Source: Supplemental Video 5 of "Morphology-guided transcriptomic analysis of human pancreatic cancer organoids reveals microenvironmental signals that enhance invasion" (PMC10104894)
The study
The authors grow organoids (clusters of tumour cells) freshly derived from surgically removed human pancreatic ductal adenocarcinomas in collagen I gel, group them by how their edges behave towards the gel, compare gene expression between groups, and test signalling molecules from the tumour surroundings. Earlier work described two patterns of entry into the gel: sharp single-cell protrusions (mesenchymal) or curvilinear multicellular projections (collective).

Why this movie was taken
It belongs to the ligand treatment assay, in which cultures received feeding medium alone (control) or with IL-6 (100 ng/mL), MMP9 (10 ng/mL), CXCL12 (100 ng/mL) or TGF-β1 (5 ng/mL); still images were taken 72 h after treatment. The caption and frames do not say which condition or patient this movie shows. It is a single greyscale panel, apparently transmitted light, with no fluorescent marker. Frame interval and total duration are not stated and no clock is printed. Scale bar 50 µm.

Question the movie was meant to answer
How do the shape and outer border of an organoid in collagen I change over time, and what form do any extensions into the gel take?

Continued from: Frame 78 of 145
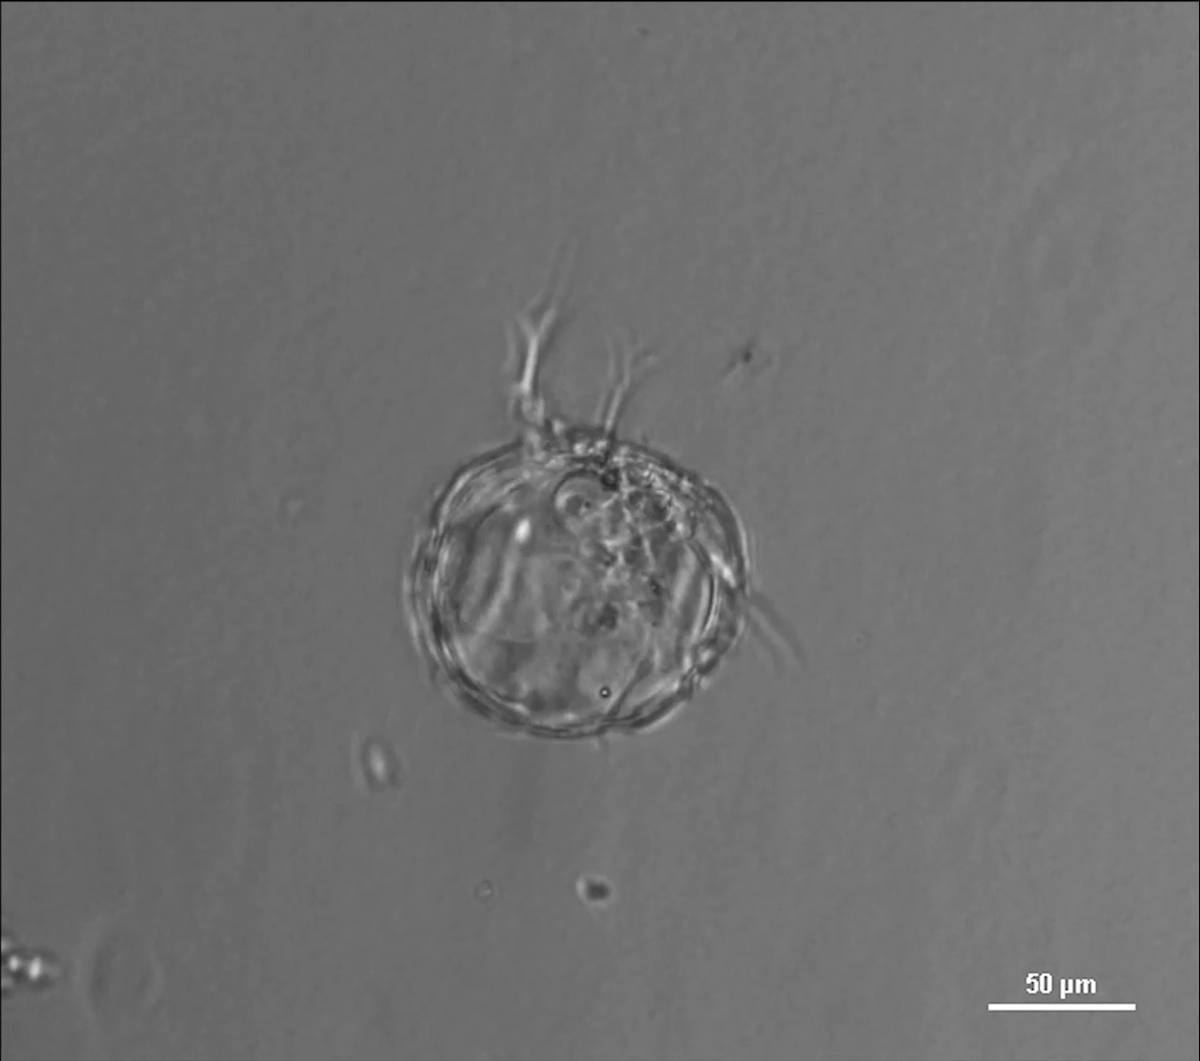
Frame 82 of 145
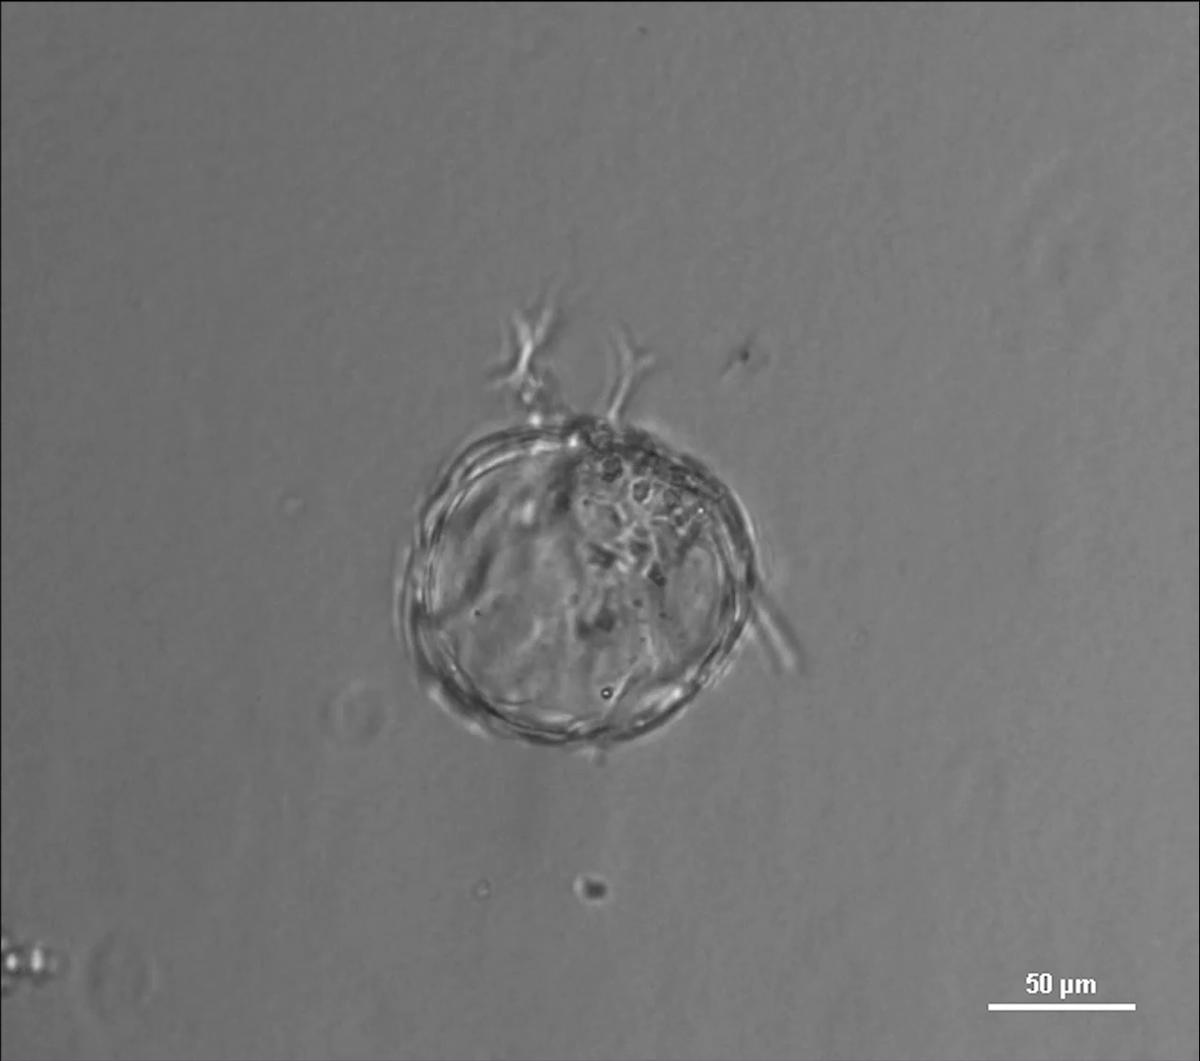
The cyst keeps filling, and its epithelium is now stretched nearly taut. The outer border grows gradually from about 115 by 101 to 122 by 110 µm, slightly past its size before the collapse, and the uneven wall on the side-process flank smooths into an even curve. Continued secretion behind a resealed wall still explains this best.

This time the border also advances about 5 µm toward the stalk, squeezing the granular cap into a thin, dark rim. The cobblestone-like bodies now show as a clearer mesh of rounded outlines, probably cap cells flattened against the cyst, although a focus change may contribute.

The stalk and its forked neighbour hold their branch points in the collagen while the wall covers more of their bases, so they look shorter without clearly retracting. The faint filament at the stalk tip comes and goes, so it is no evidence of sustained growth. The paired side lines look more solid but stay about 30 µm long. No cohesive strand forms.

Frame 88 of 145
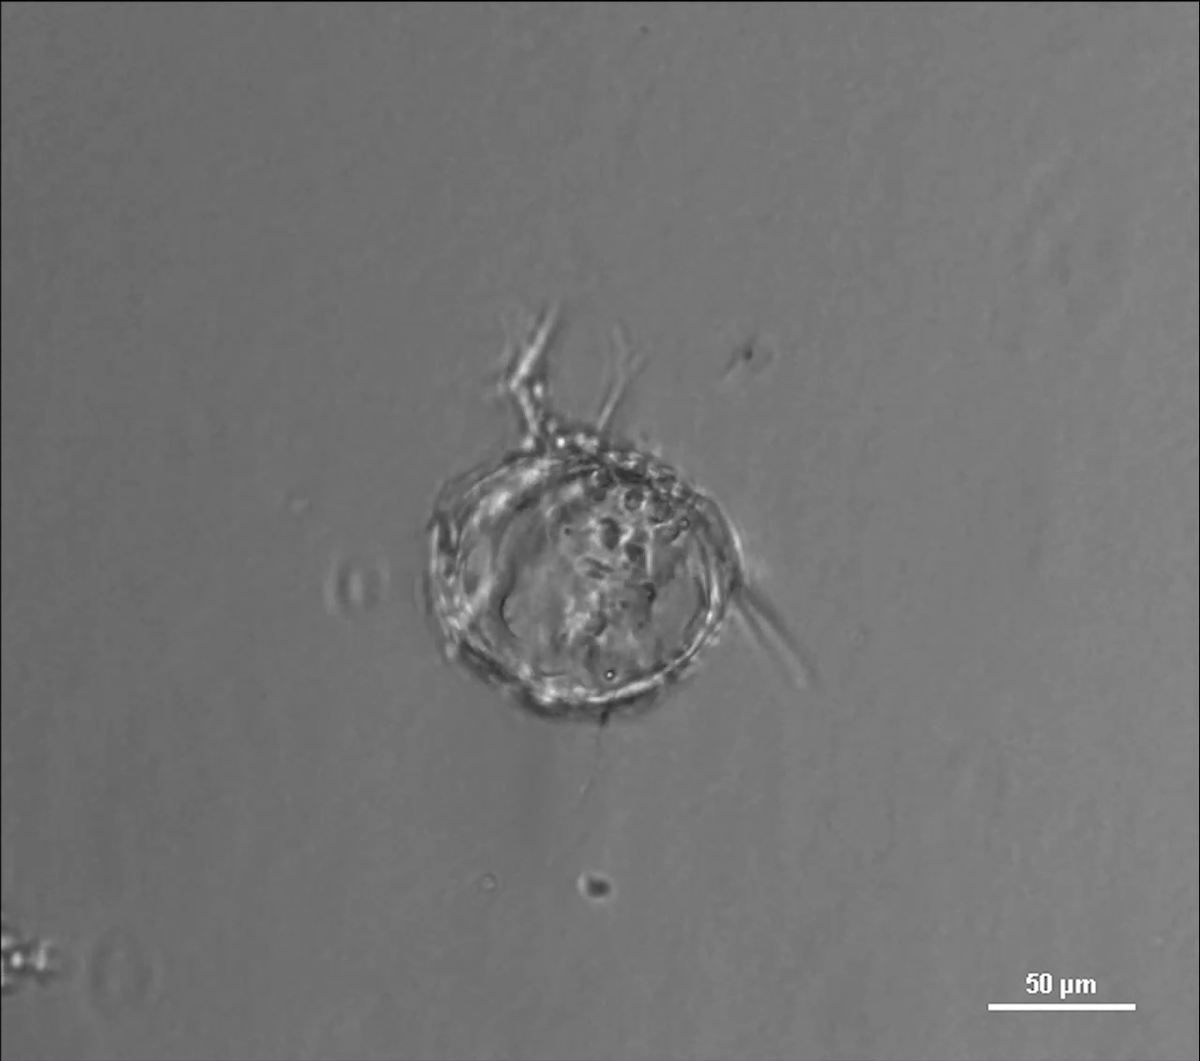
The cyst deflates again soon after its epithelium became nearly taut, which fits a wall that leaks once lumen pressure and stretch run high. It first shrinks slightly, to about 120 by 104 µm, then refills to its earlier size or just beyond, about 124 by 111 µm. Between the last two frames it drops to about 107 by 93 µm, more than a third of its volume if depth scales alike. No breach is visible, so actomyosin contraction could contribute. In other pancreas organoid cultures, small organoids also inflate and suddenly collapse several times, which has been modelled as rupture of the cell layer by secreted fluid (PMC7903752).

The slackened epithelium thickens and folds, most clearly on the flank opposite the side process, where a scalloped inner edge now bounds the lumen. The granular cap re-emerges as a broader rim.

The stalk and its neighbour keep their branch points as the border retreats, re-exposing the stalk's beaded base. The paired side lines reach about 43 µm, partly through a real outward shift of their tips. A fine thread reappears on the far side, perhaps the earlier spike uncovered or a collagen strand pulled taut. No cohesive strand forms.

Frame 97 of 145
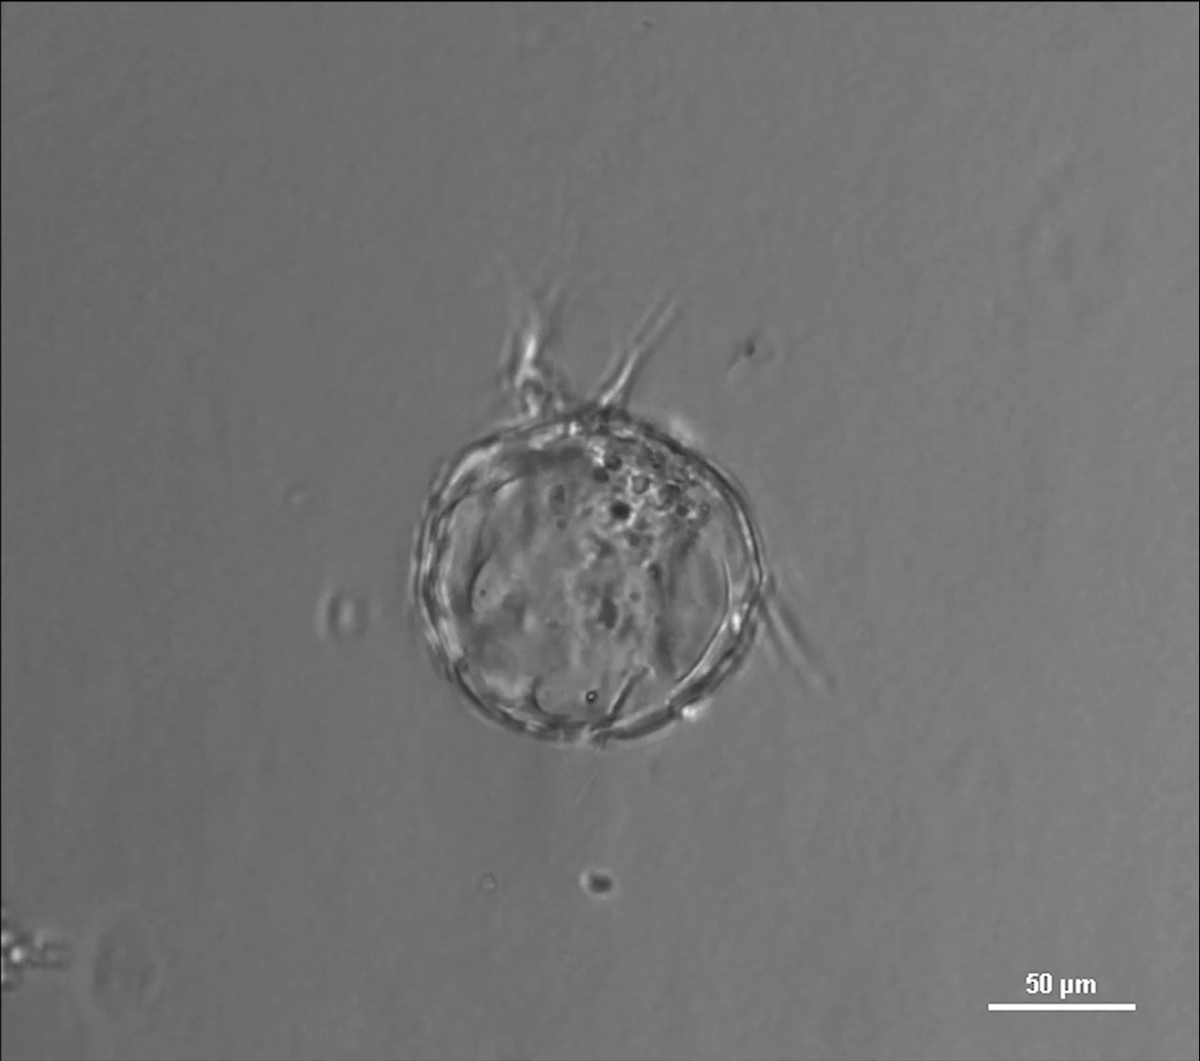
The epithelium reseals and refills the cyst at once. The outer border expands steadily through the interval, from about 107 by 93 to 118 by 113 µm, a gain of roughly half in volume if depth scales alike. Such quick recovery suggests a small, transient leak rather than lasting barrier damage, with continued secretion, although relaxing wall contraction could also contribute. The scalloped flank unfolds into a thinner wall, and the cap is squeezed into a rim again.

The process beside the stalk thickens, tilts away from the stalk and lengthens to about 42 µm even as the border covers its base, so its tips truly advance. The stalk is less stable: the advancing wall bunches its base while its fork shifts slightly outward. The paired side lines move outward without lengthening. A dark line now crosses the cyst outline near the far-side spike's root, perhaps a wall crease or the overrun spike. No cohesive strand forms.

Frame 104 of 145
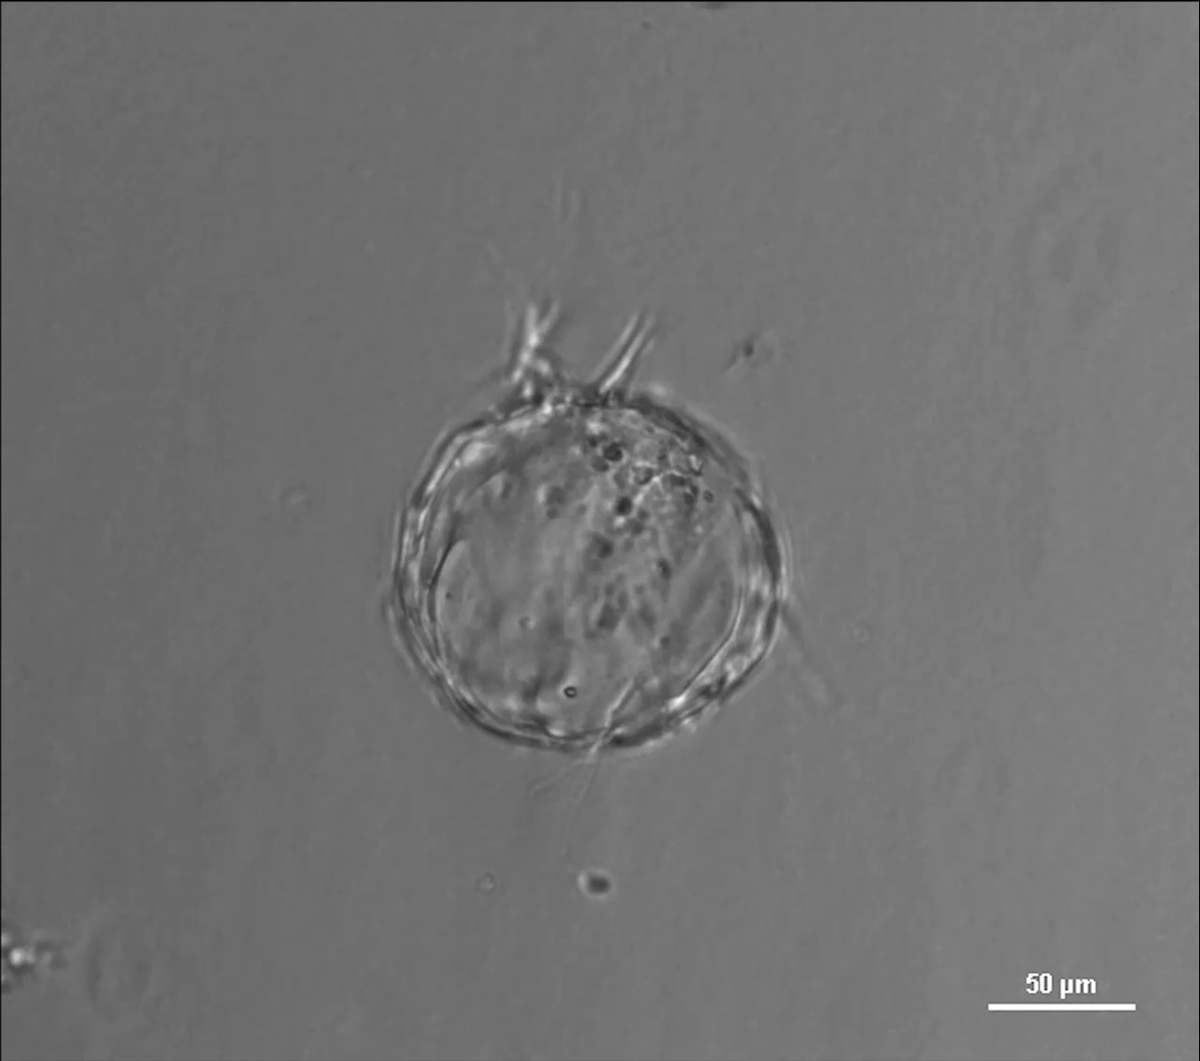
The epithelium keeps swelling without another leak and now exceeds its earlier maximum, so there is no fixed size at which the wall fails. The outer border widens quickly at first, then levels off, going from about 118 by 113 to 134 by 123 µm, roughly a 35-40% volume gain if depth scales alike. Continued secretion behind a sealed wall fits best. The double-contoured wall does not thin evenly, so added or rearranged cells may contribute, although a focus shift could also alter its thickness.

The neighbour of the stalk reverses part of its recent advance: its tips swing back toward the stalk and withdraw, leaving about 30 µm as the border covers its base. The stalk's visible arms also shorten, while the side lines fade without clear tip retreat. On the far side, fine threads splay to nearly 40 µm, in line with the dark line crossing the border. This favours an overrun process over a wall crease. Extensions remain slender and dynamic, with no cohesive strand.

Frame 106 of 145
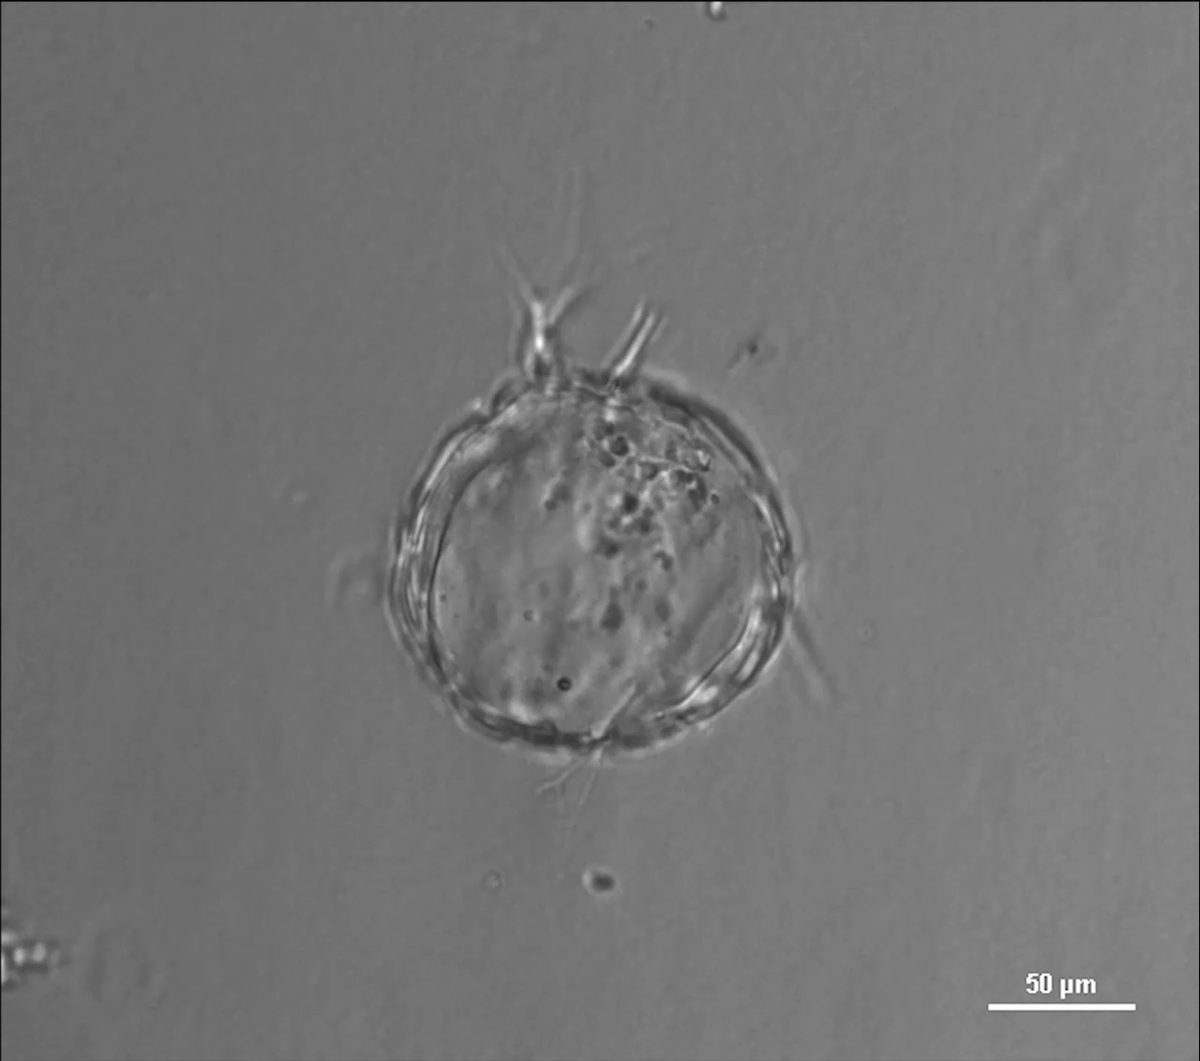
The epithelium keeps secreting behind a sealed wall, so the cyst still inflates, though only modestly. The outer border grows from about 134 by 123 to 137 by 129 µm, roughly a tenth more volume if depth scales alike, with the clearest advance (about 5 µm) toward the stalk. The lumen's inner edge also moves outward on the side-process flank, so the wall thins there, while the opposite flank stays thick and double-contoured.

The stalk recovers from its bunched state, mainly in the last step. Its base straightens and its arms splay again, one fine branch reaching about 45 µm from the wall. Renewed extension is possible, but a focus shift may reveal filaments that were already there, because the side lines regain contrast without lengthening. That supports reading their earlier fading as optical rather than as retraction. The neighbour's tips edge outward with the advancing wall, so its visible length hardly changes. The far-side threads show a clearer small fork. No cell body or cohesive strand leaves the wall.

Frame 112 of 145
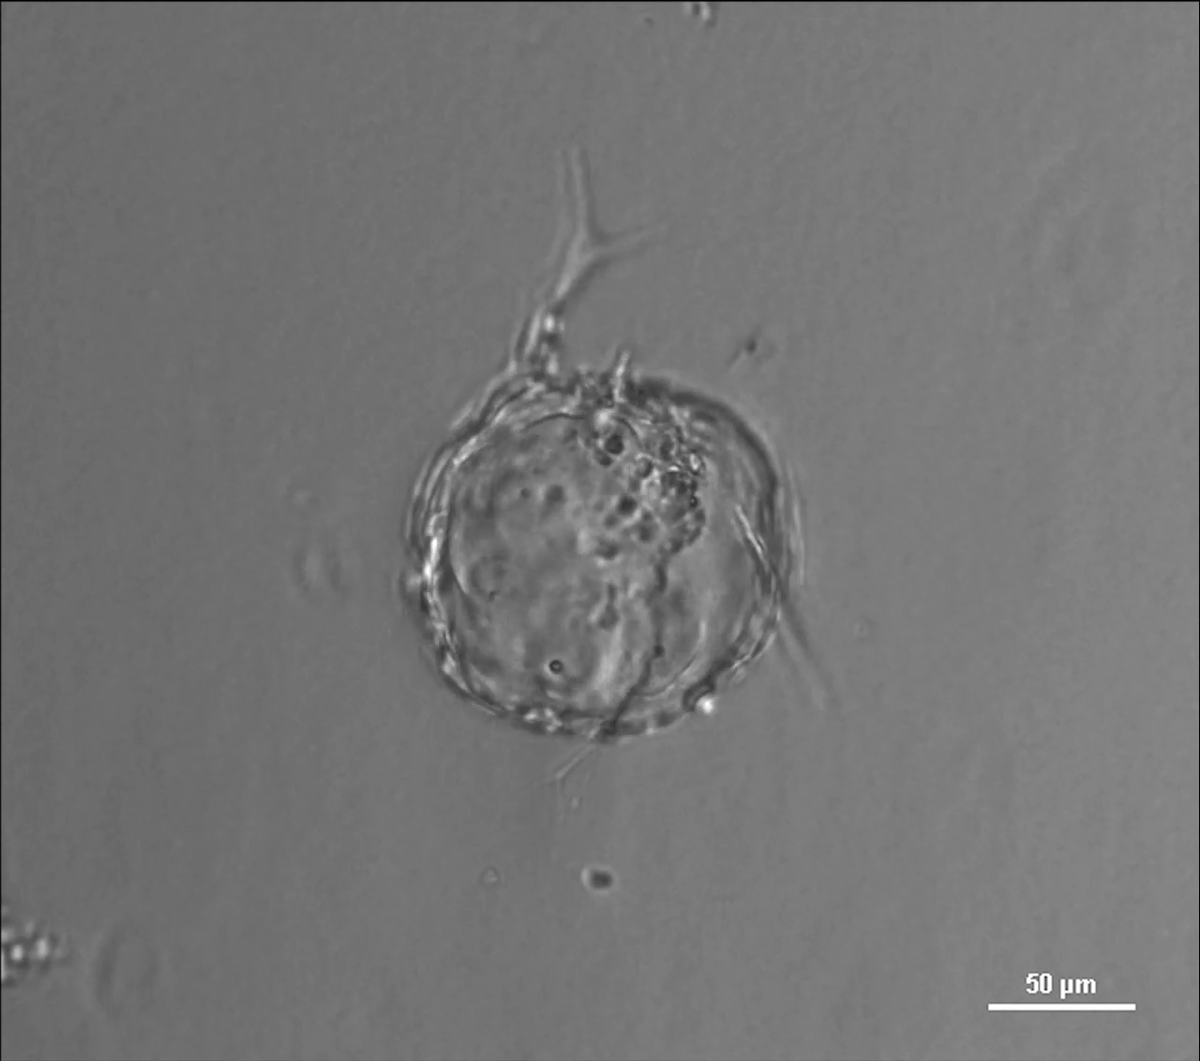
The cyst's long refill ends in another partial deflation, while its two main processes remodel in opposite directions. The outer border first creeps outward to about 142 by 131 µm, its largest size so far, then drops in the last step to about 126 by 122 µm, roughly a quarter less volume if depth scales alike. The epithelium bunches into a rougher wall. Slow filling and sudden loss again fit a transient leak, although contraction could contribute.

The stalk's change starts before this loss. One arm thickens into the main shaft, the other fades, and a new Y-shaped fork forms further out, with tips nearly 80 µm from the wall. A faint filament already reached close to there, so the process probably fills out and reinforces an existing path, with only modest tip advance. Its neighbour holds, then abruptly withdraws to a stub of roughly 10-15 µm, also before the deflation, so pressure loss did not trigger it; lost adhesion is likelier.

A wavy dark line now runs from the far-side root to the cobblestone mesh, reviving the wall-crease explanation. No cohesive strand forms.

